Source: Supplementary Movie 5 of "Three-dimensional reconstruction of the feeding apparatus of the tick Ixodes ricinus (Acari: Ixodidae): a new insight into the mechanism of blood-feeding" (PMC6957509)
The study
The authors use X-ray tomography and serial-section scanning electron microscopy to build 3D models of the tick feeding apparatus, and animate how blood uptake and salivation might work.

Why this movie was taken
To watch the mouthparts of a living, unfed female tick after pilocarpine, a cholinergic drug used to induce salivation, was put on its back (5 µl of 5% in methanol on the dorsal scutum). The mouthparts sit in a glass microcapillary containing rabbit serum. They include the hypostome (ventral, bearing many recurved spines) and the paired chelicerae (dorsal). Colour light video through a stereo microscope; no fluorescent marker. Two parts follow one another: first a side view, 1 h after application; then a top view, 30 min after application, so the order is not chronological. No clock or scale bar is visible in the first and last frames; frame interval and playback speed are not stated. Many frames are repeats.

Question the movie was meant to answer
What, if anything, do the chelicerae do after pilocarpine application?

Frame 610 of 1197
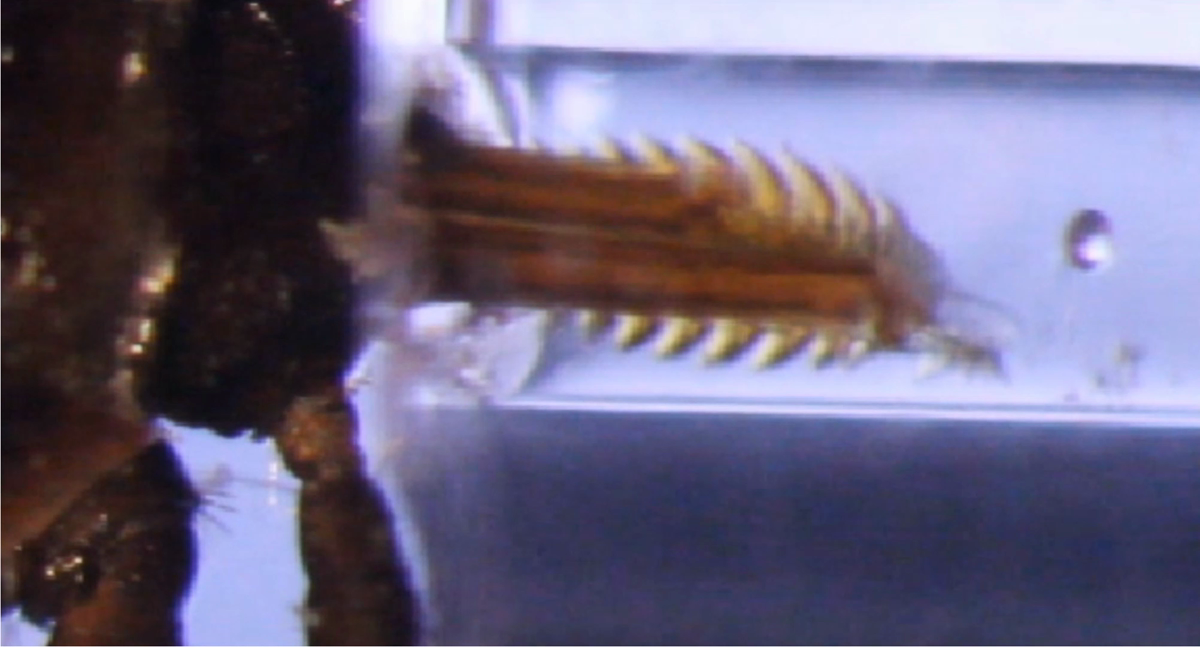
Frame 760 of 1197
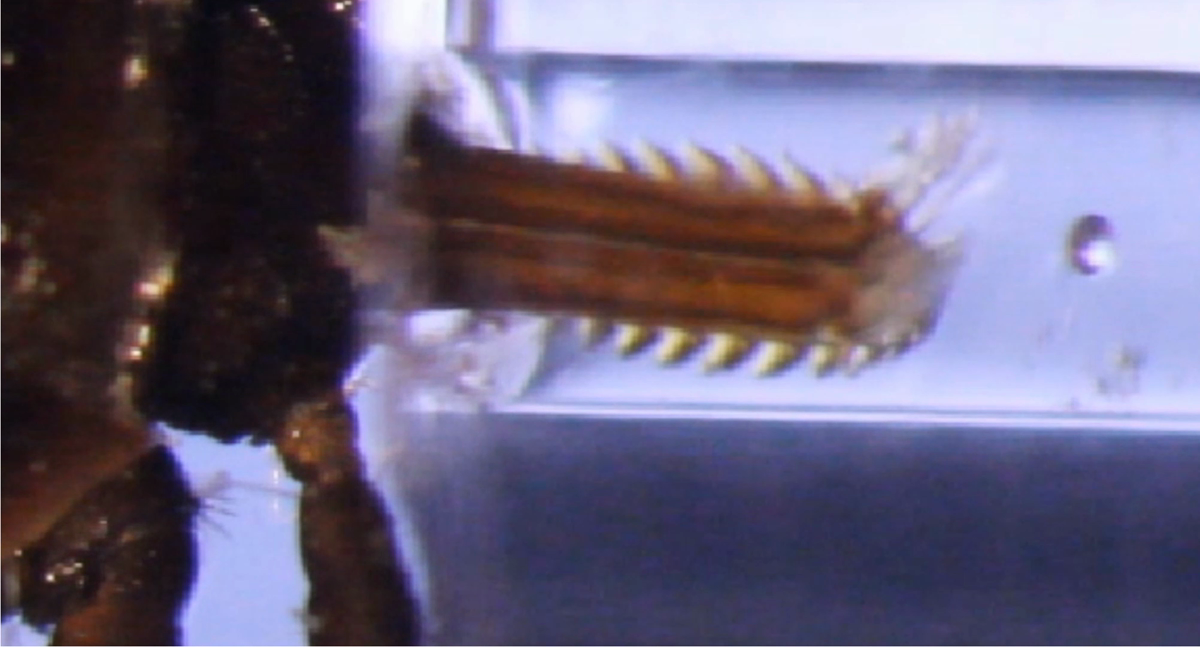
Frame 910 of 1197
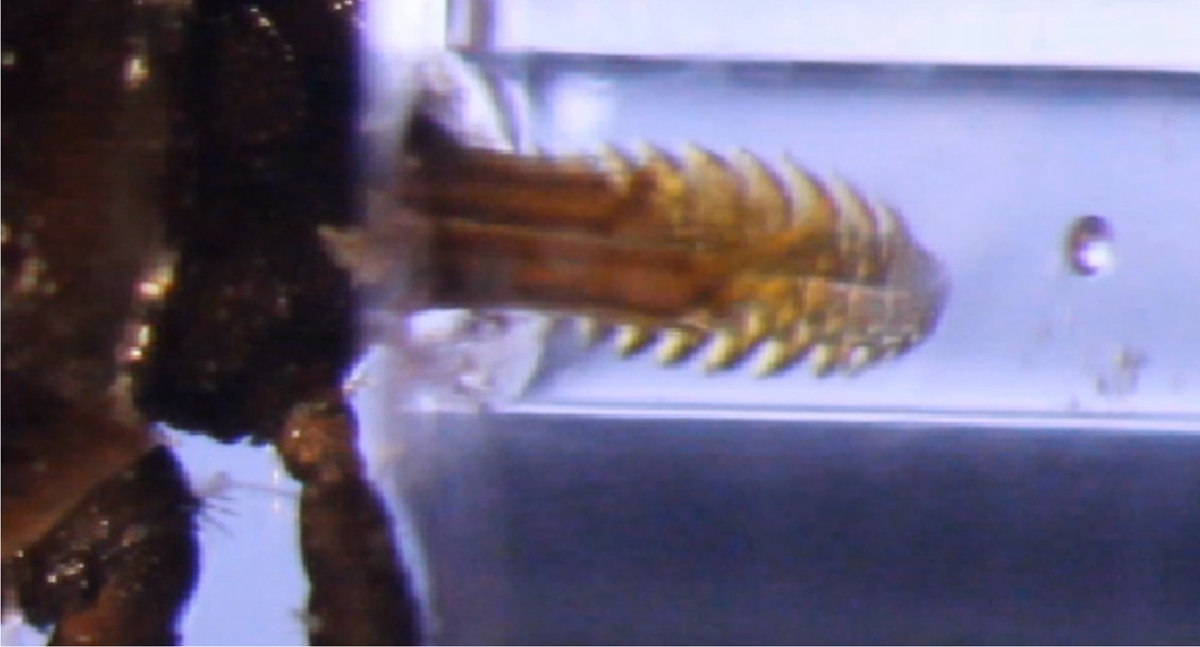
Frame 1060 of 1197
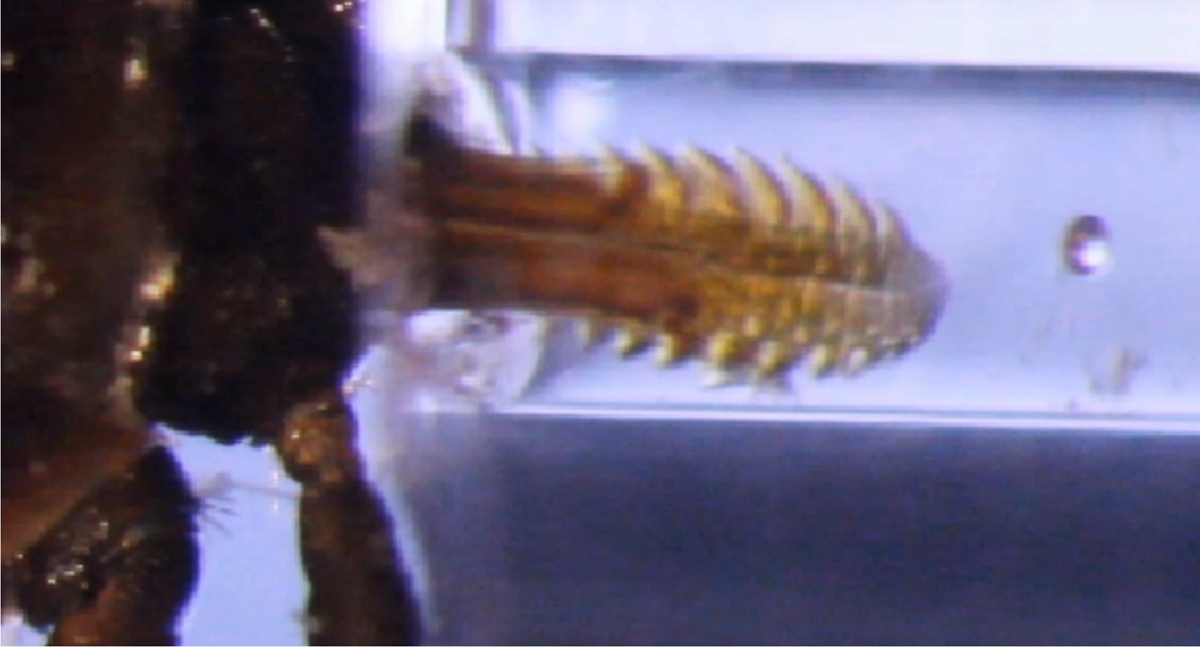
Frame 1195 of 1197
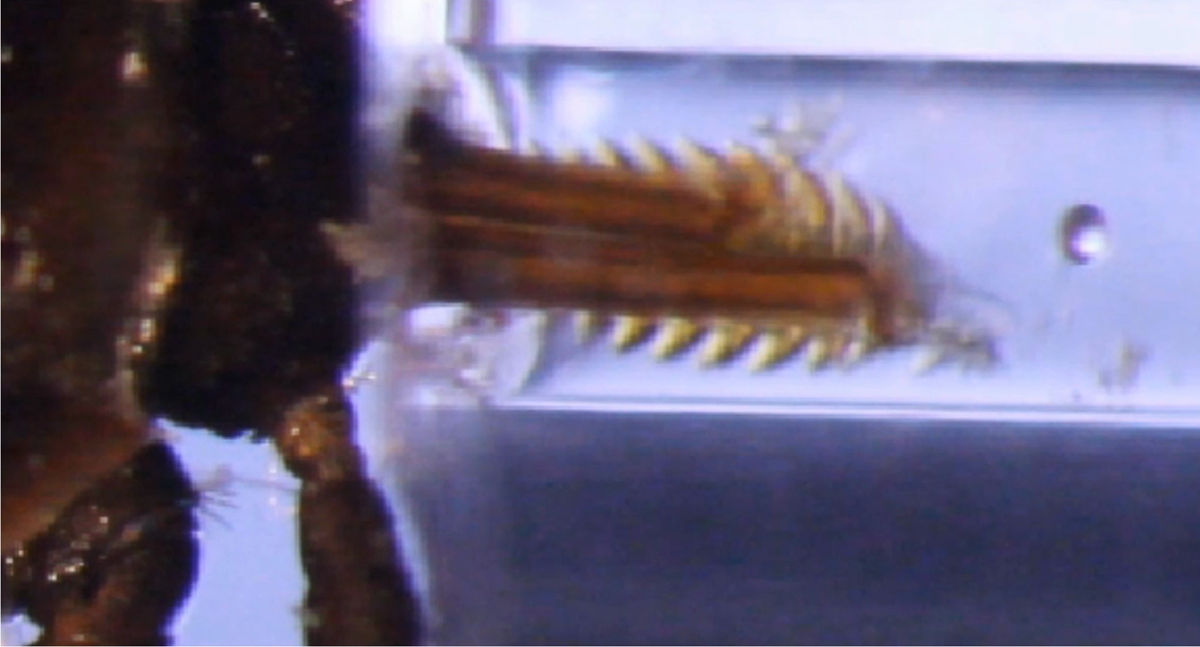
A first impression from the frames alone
Two coordination modes without skin: joint, breaststroke-like strokes at 30 min and one-for-one alternation at 1 h. Frames show: from above, both shafts lie back with digits spread (649), both are out together (683, 956, 1024), and at other times they are offset (751, 887). The side view alternates one for one. Established: work on Ixodes skin entry describes alternating cheliceral strokes, then joint flexions of both chelicerae that pull the hypostome in. Inference: pilocarpine may release both parts of this penetration programme, or one circuit with variable left-right coupling. Shown by hours after dosing, the joint strokes come before the alternation, the reverse of the natural order. That would mean the order is not fixed centrally, and that skin resistance or hypostome anchoring normally selects the mode. Different ticks, sessions or playback speeds are plausible simpler explanations.

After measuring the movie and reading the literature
Drugged tick's two cutting mouthparts drift in timing
In one clip of a drug-treated tick seen from above, its two cutting mouthparts drew back at nearly the same time in 7 of 10 strokes by one side and out of step in the other 3, so the clip shows mixed timing rather than a fixed joint stroke.

First, what could not be tested. Nothing was filmed before dosing or after methanol alone, there is one clip per time point, and the paper does not say whether both clips show the same tick. The drug's role, any order in time and any neural mechanism are therefore untested. Two of three statistical tests also failed to separate the top-view timing from two unrelated rhythms.

The first reader saw joint strokes from above at 30 min and turn-taking from the side at 1 h. The pixels bear out part of this.

From above, each shaft can be followed against the spiny hypostome. They do sometimes withdraw side by side, reaching full retraction together at frame 661. But the clip does not hold one style. The image-lower chelicera makes seven regular retractions, about 82 frames apart; the upper makes ten irregular ones. Seven of the ten lie within 12 frames of a lower retraction, before or after; three come while the lower is extended, near antiphase. The pair is offset 39% of the time. An interval shuffle suggests attraction to joint retraction (p=0.026), but circular shifts do not (p=0.12 and 0.23), and phase concentration is low (R=0.22).

From the side, 5 of 5 near-side cycles contain one far-side extension, at phase 0.30-0.65 (p=0.008), read by eye from overlapping shafts. Even so, both are well back near frames 293 and 479-487. The end of the side view is a frozen still.

Movie 6, a partly fed female at 30 min, shows both joint and one-sided positions by eye. It does not confirm extra strokes on one side: the automatic trace, which mixes the two sides, gave 10 and 9 peaks and r=0.56.

So what is seen is mixed timing in one top clip and alternation in one side clip. A reversed skin-entry programme is not supported: both kinds of stroke are interleaved at 30 min. Weak or variable coupling of two one-sided rhythms is my preferred account, at about even odds; pilocarpine reveals such rhythms in locusts, but for ticks this is inference. Different ticks could by themselves explain the contrast between clips.

The source paper already says the chelicerae move 'in a slightly asynchronous manner' after pilocarpine, without measuring it; its Figure 2 and supplement add nothing on this. The skin-entry and two-photon papers could not be opened. What is left is a small measured description. A continuous top-view film of one tick, with vehicle control and known frame rate, would decide.

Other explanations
1. No coupling in the top view: two unrelated rhythms of similar period (about 17%). For: circular shifts p=0.12 and 0.23, R=0.22. Against: interval shuffle p=0.026. Not excluded; the tests have little power with 7 and 10 events.

2. Different tick or session explains the top/side contrast (about 15%; compatible with the best explanation). For: different view, mounting and light; legend silent on identity. Against: nothing.

3. Real change from mixed phase to alternation with time after dosing in one tick (about 10%). For: legend times. Against: one clip per time, identity unknown.

4. Two-part skin-entry programme released in reverse order (about 5%). For: joint and alternating strokes both occur without skin. Against: they are interleaved at 30 min (7 and 3 of 10), with no block switch; flexion that would pull in a hypostome was not measured; the entry paper could not be opened.

5. Playback, editing or viewing artefact (about 3%). For: frozen tail, repeats, unknown speed, overlap in side view. Against: these act on both shafts alike; a check shows smooth joint withdrawal.

6. Spontaneous movement, or irritation by capillary or methanol, as the cause instead of pilocarpine: not weighable without controls; it concerns cause, not timing.

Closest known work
Nearest opened: PMC6957509 (source). Same movies; already reports slightly asynchronous motion under pilocarpine. What is left as new is only description: 7 near-joint and 3 near-antiphase retractions in one top clip, and 5 of 5 alternating cycles in one side clip.

PMC3650027 (passages opened): pilocarpine evokes walking and flight rhythms in locusts without sensory feedback, from largely independent generators with variable coupling. Same in kind; differs in animal, appendages and nerve recordings.

Richter et al. 2013, I. ricinus skin entry (PMC3712413 tried, not available): recalled only, alternating then joint strokes. A lead, not a test.

Bockenstedt et al. (PMC3941451 tried, not available): known only through the source paper; slightly asynchronous extensions in feeding I. scapularis.

PMC7524744 (abstract only): cholinergic innervation of Ixodes salivary acini; not chelicerae. PMC5947171 (passages opened): cement review; nothing found on stroke coordination.

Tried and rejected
First top-view tracker saturated on the fixed brown background; replaced, though it still flattens some protraction peaks (near 757, 1081), so retraction times are used. Side-view trailing-edge tracker failed; side events were read by eye. Movie 6 automatic trace mixed the sides and gave near-equal counts (10 and 9), so my earlier 'two-to-one' reading of Movie 6 is withdrawn, as is any claim that the same side leads in both movies. A purely joint mode at 30 min is rejected (3 of 10 near antiphase, 39% offset). Strictly complementary positions at 1 h are rejected (joint withdrawal at about 293 and 479-487). Speed in seconds could not be derived.

